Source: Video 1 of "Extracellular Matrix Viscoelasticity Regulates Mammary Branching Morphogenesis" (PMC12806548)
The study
The authors embed spheroids of MCF10A cells (a human mammary epithelial line, about 3000 cells per spheroid) in 3D gels of alginate and collagen I. The gels have similar stiffness (about 200 Pa) but differ in how quickly they relax stress under a held deformation. The authors ask how this affects the shape of the spheroids and the forces they apply to the matrix.

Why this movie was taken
It shows one untreated spheroid in the fast stress-relaxing gel (stress half-time about 100 s); a companion movie shows a slow-relaxing gel. Brightfield (grey) is overlaid with the fluorescence of 0.2 µm beads (green), which are embedded in the gel and serve as markers of matrix displacement. The cells carry no fluorescent label. Single panel, 10x objective. Imaging was done 48 h after encapsulation, one frame every 10 min for about 16.5 h; the printed clock starts at zero. No scale bar is visible in the frames seen.

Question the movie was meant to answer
How does the spheroid's size and outline change over time in this gel, and do the surrounding beads move, and if so, in which direction and how far?

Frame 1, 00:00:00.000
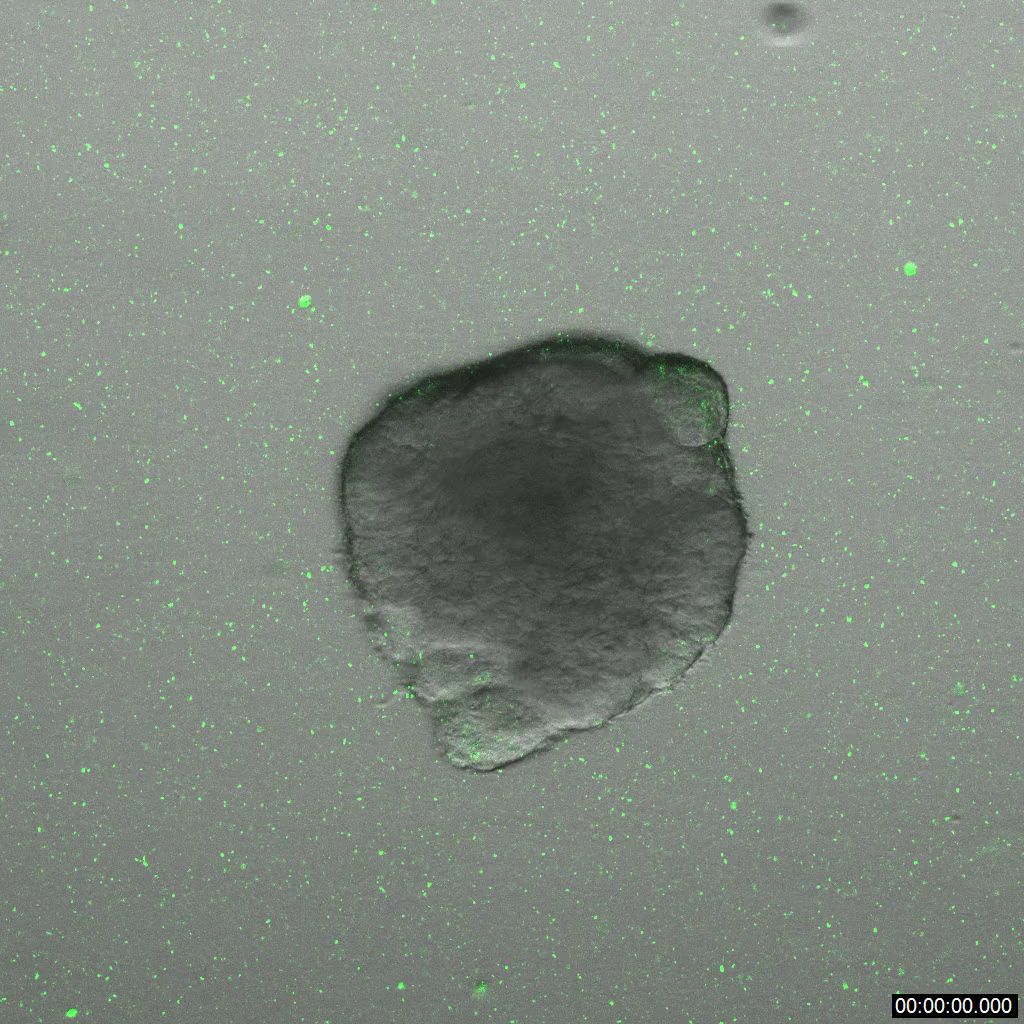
An MCF10A spheroid is a compact ball of mammary epithelial cells that hold each other through cadherin junctions and pull on those junctions with actomyosin. At its surface the cells can grip collagen I through integrins, while alginate, which mammalian cells neither bind nor digest, supplies most of the confinement. In this fast-relaxing gel, a sustained push or pull should be partly dissipated within minutes as the network rearranges, so slow growth or migration can remodel the matrix instead of meeting a lasting elastic restoring force. The embedded beads will report this: outward displacement would mean the tissue pushes, inward displacement that it pulls.

After 48 h in the gel, the spheroid is already not a simple sphere. Its cells form a thick, light-blocking core with a mostly smooth, sharply bounded margin, but two lobes bulge out at roughly opposite ends, one rounded and one more irregular and translucent, so probably thinner. Fine spikes beside the irregular lobe and along one flank may be cell protrusions or collagen fibres. Beads are scattered through the gel with no obvious depleted or compacted shell, and some overlie the lobes, either in gel above or below them or attached to cells. One frame cannot show force direction; the lobes suggest only that expansion has been uneven.

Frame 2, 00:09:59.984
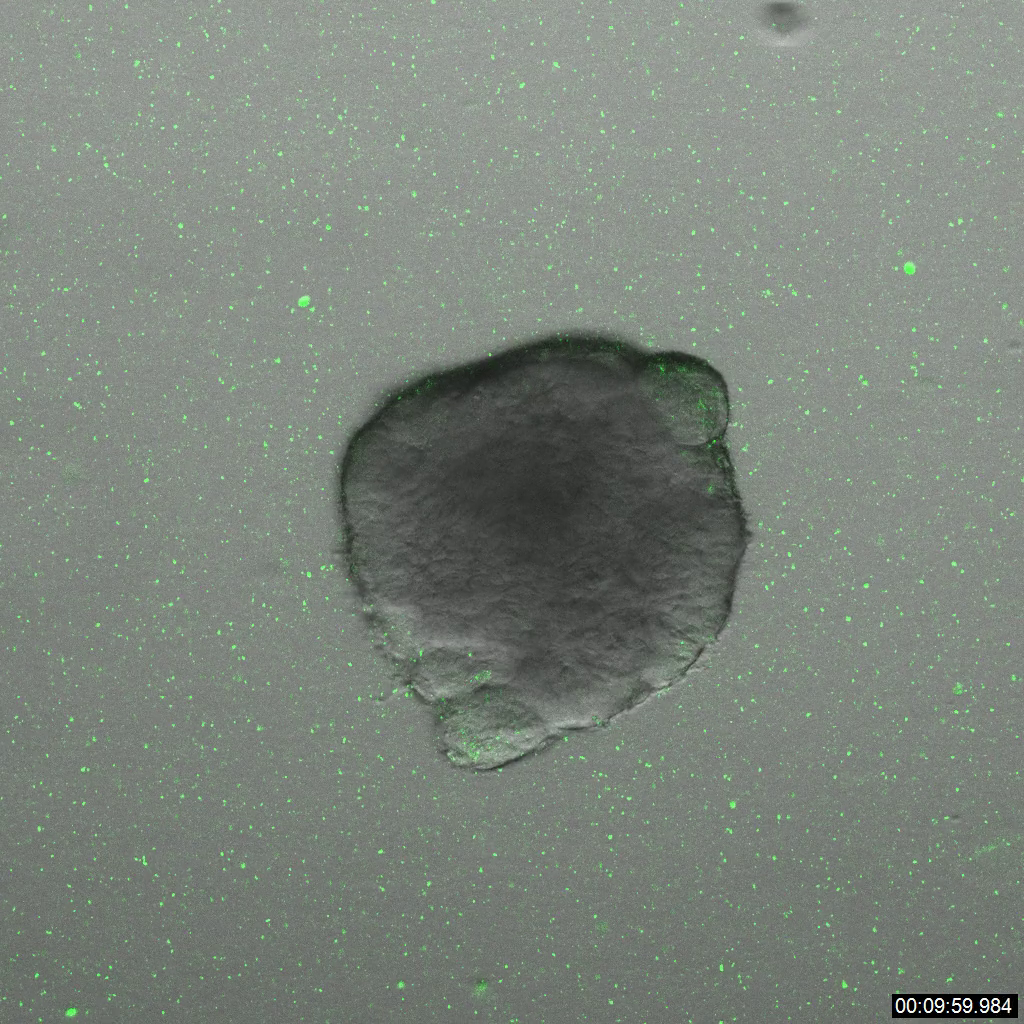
Over these ten minutes the spheroid holds its shape. Its margin and both lobes keep essentially the same outline, and beads in the surrounding gel, including those close to the surface, show no clear inward or outward displacement. The interval spans about six stress half-times, so the gel has had time to dissipate much of any newly applied load. The cells are therefore probably deforming the matrix too slowly to see in one step, as expected if growth and collective rearrangement take hours. Still beads do not mean zero force, because they report displacement and a steady, balanced tension would leave them in place.

The fine texture of the tissue and the speckles over both lobes differ slightly. Surface cells may be shifting and carrying attached beads, but a small focus change could do the same, so I would not yet call this motion.

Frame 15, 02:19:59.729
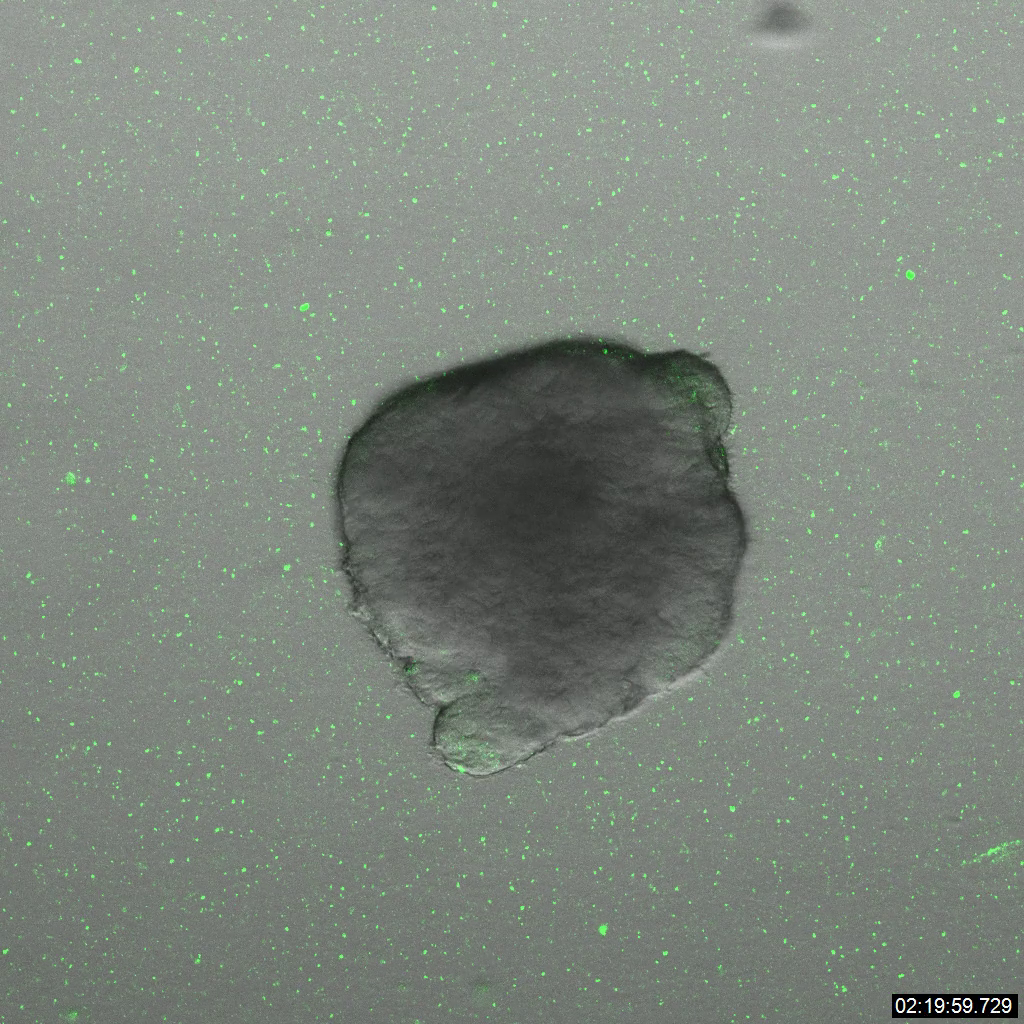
Over these two hours the spheroid as a whole neither expands nor contracts measurably, while its lobes are probably remodelling locally. The main body keeps its width and corner-like shape. Two large bead clumps on either side shift together with the tissue, mostly early on, so this is field drift rather than the spheroid pulling or pushing the gel. Other beads appear or vanish as the focal plane changes, which limits any reading of small displacements.

The rounded lobe changes most: its smooth, dark rim becomes thinner and more irregular, a fine spike now projects from its outer edge, and the cleft between it and the flank looks more ragged. The cleft above the opposite lobe also sharpens, with short spikes along the adjoining flank. These could be surface cells extending actin-driven protrusions along collagen and rearranging within the lobes, but a different optical slice through a curved surface could look similar. Any outward gain is only marginal so far.

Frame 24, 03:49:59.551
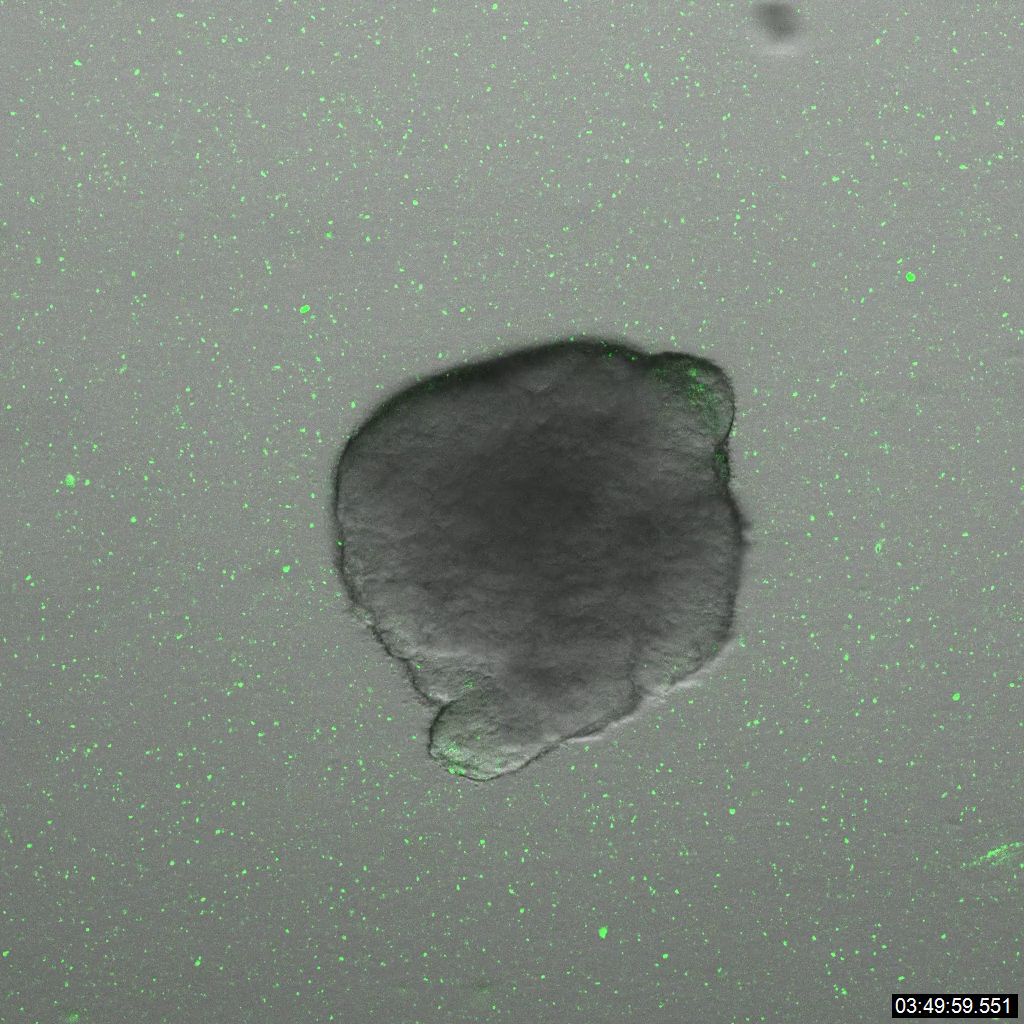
The spheroid keeps remodelling its surface without clear overall growth, and any outward gain is confined to a few places. The irregular lobe advances slightly beyond the small common drift shared by the bead clumps. The neighbouring flank creeps outward a little and loses most of its spikes. The rounded lobe regains a smooth, convex margin, and the spike seen on it earlier is gone, so that feature was a transient protrusion or a focus effect rather than the start of invasion.

On the other side of the irregular lobe, a crease gradually deepens into the tissue, with fine spikes outside it. Cells may be pulling inward there through cortical actomyosin while adhesions or collagen strands hold the edge, although a tilted optical slice could also reveal a pre-existing fold.

Nearby gel beads show no coherent radial motion. The forces are therefore balanced, too weak, or too local to displace the matrix visibly, or the displacement is out of plane.

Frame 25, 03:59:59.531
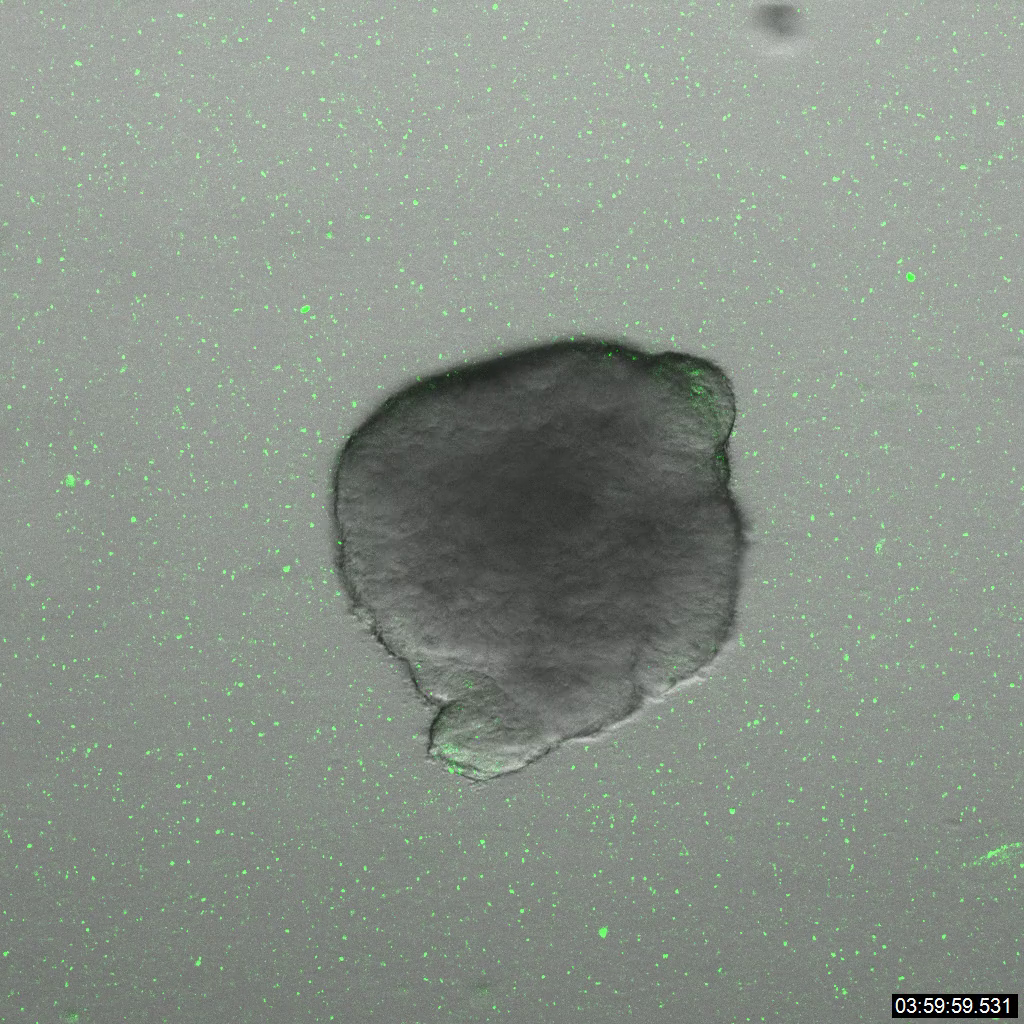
The spheroid holds its overall size and shape over these ten minutes: the main body, both lobes and the clefts between them and the flanks keep their positions, and the surrounding beads stay in place right up to the tissue edge. The cells therefore add no net push or pull large enough to displace the gel visibly, although slow or balanced forces would escape detection here.

The whole field becomes slightly brighter, so small differences in surface texture should not be read as cell behaviour. The rounded lobe's rim looks a little rougher and short spikes stand out more on the flank leading to the irregular lobe, but brighter illumination alone could make them clearer.

The crease beside the irregular lobe keeps its depth and position, and bead signal in the cleft beneath the rounded lobe is essentially unchanged. A fold that persists without deepening gives no sign of active contraction at this moment, but it does not rule out slow contraction over hours.

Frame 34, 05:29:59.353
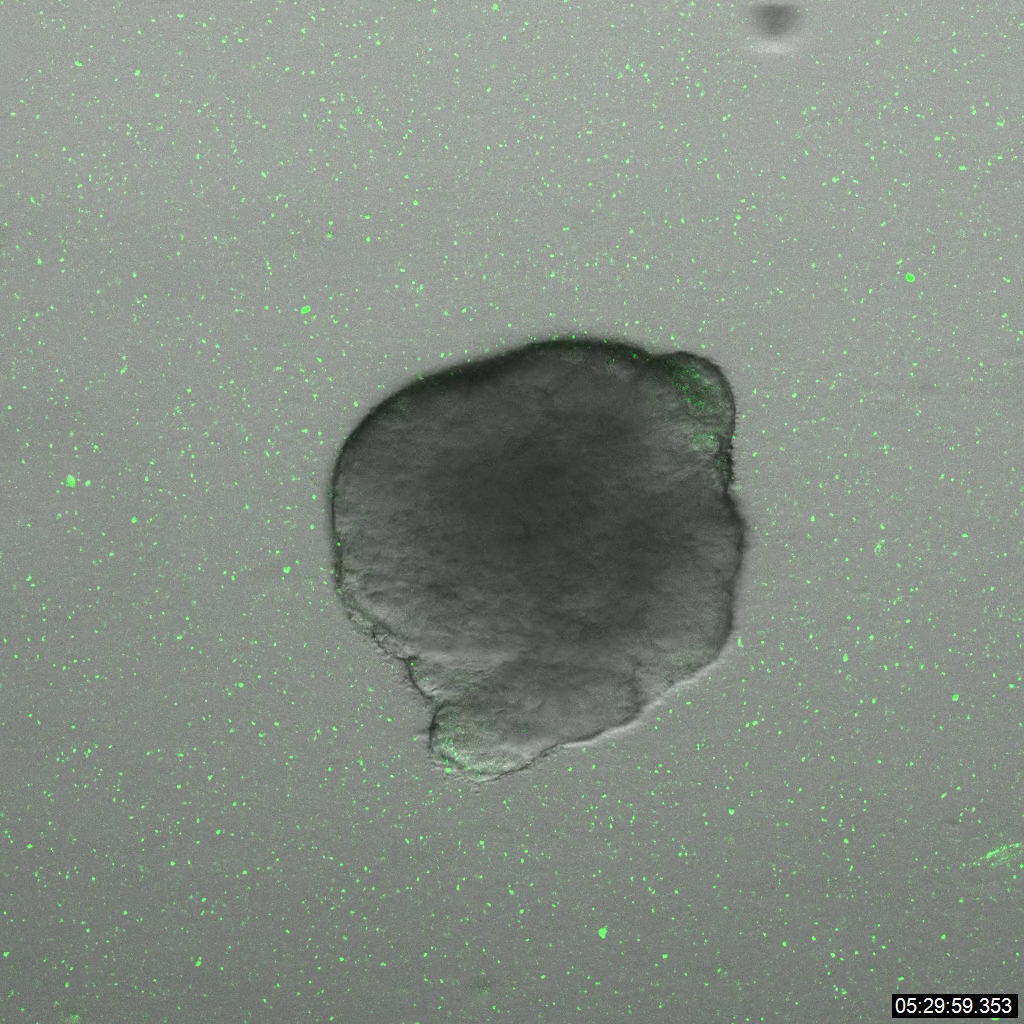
The spheroid is reshaping its surface over these ninety minutes while its overall size stays almost constant. The main body and the tips of both lobes hold their positions, and the large bead clumps in the gel do not move, so the tissue is not measurably pushing or pulling the matrix in this plane.

The clearest gradual change is at the irregular lobe: the dark line at its base fades, and the lobe blends into a broader translucent shelf of neighbouring tissue. Cells there may be spreading and rearranging across the fold, although a shift in optical plane could also hide it. The flank leading to this lobe becomes more ragged and layered, consistent with surface cells loosening or extending short protrusions.

Bead signal spreads from the rounded lobe toward its base, forming a second patch while the cleft edge roughens. Moving surface cells may be carrying attached beads, but this speckle cannot be read as gel displacement while beads in the open gel remain still.

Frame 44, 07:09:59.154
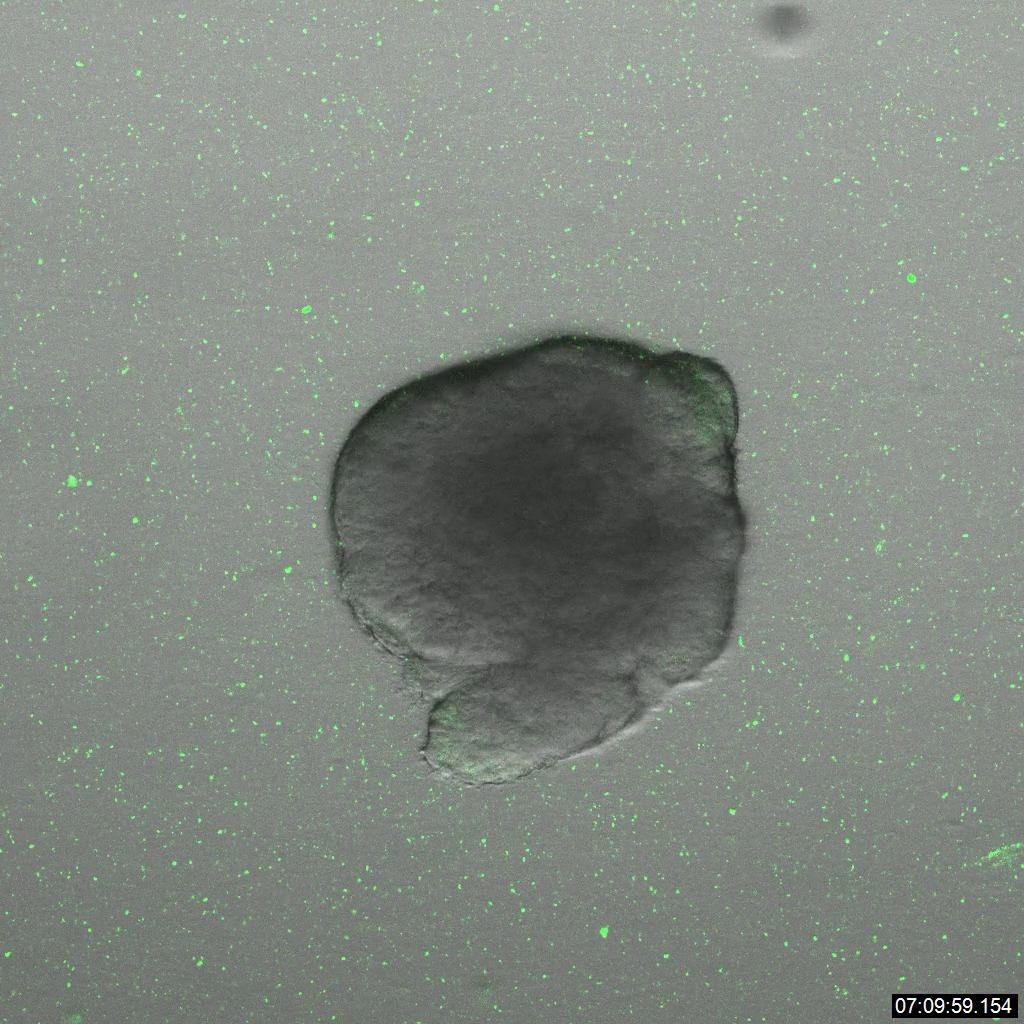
The tissue around the irregular lobe is separating into a more distinct bud, while the spheroid as a whole gains very little size. The small bulge between this lobe and the flank gradually shrinks back, leaving a notch crossed by fine strands, and the crease from it extends along the lobe's base. The lobe and its translucent shelf now form one oval mass, so the earlier blending was not a lasting merger. The lobe's underside advances by one to two percent of the spheroid's width, and the margin beside the rounded lobe rises by about one percent.

Cells at the notch are probably drawing together through junctional and cortical actomyosin tension, pulling away from strands that may be collagen fibres or retraction fibres. The gradual change favours real remodelling, though some focus contribution remains possible.

The rounded lobe only becomes slightly more angular. Most gel beads near the tissue now creep toward it, by about 0.1 percent of its width and up to 0.2–0.3 percent beside the irregular lobe and the opposite flank. This is barely detectable, but the shared direction suggests the tissue is beginning to pull on the matrix even as parts of its margin advance.

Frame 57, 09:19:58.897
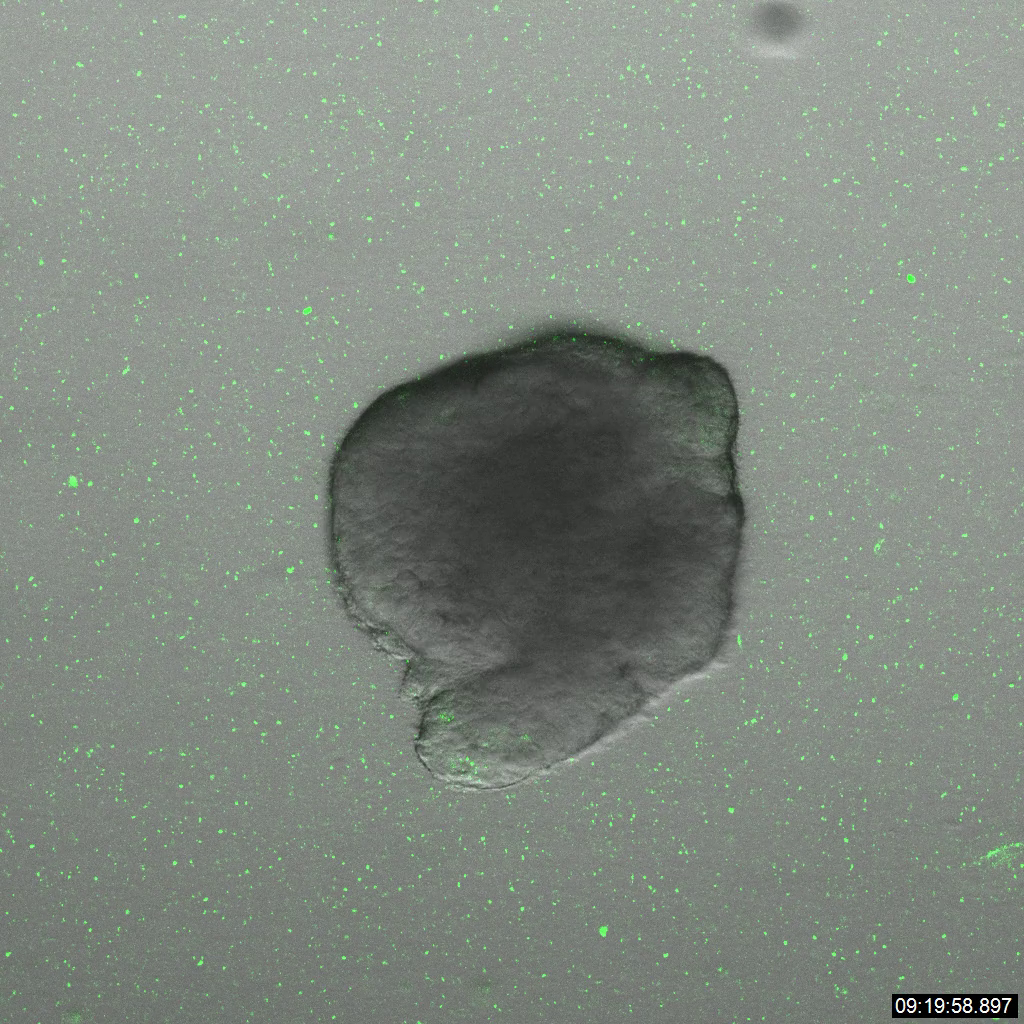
The spheroid pulls the surrounding gel inward while parts of its own margin move outward. Nearly all beads near the tissue creep toward it by about 0.3 percent of its width, and by up to 0.5 percent beside the opposite flank; beads farther away follow by less. Inward motion that weakens with distance is what a contractile tissue gripping collagen would produce, whereas uniform gel shrinkage would make it grow with distance.

At the same time the irregular lobe's tip and underside advance by two to three percent, and the margin beside the rounded lobe rises by about two percent. This upper margin blurs, so focus may exaggerate its gain.

The budding of the irregular lobe has not progressed further. The dark crease at its base gradually fades and the flank on its far side straightens toward the main body. Junctional and cortical tension may be smoothing the fold, or the fold may be leaving the optical plane. On the notch side, a small pointed tab of tissue with fine spikes emerges early and persists, so cells there may be holding onto collagen.

The cleft beside the rounded lobe becomes shallower, and its bead signal spreads along the outer flank. On the irregular lobe, beads gather into brighter clusters, probably carried or taken up by surface cells.

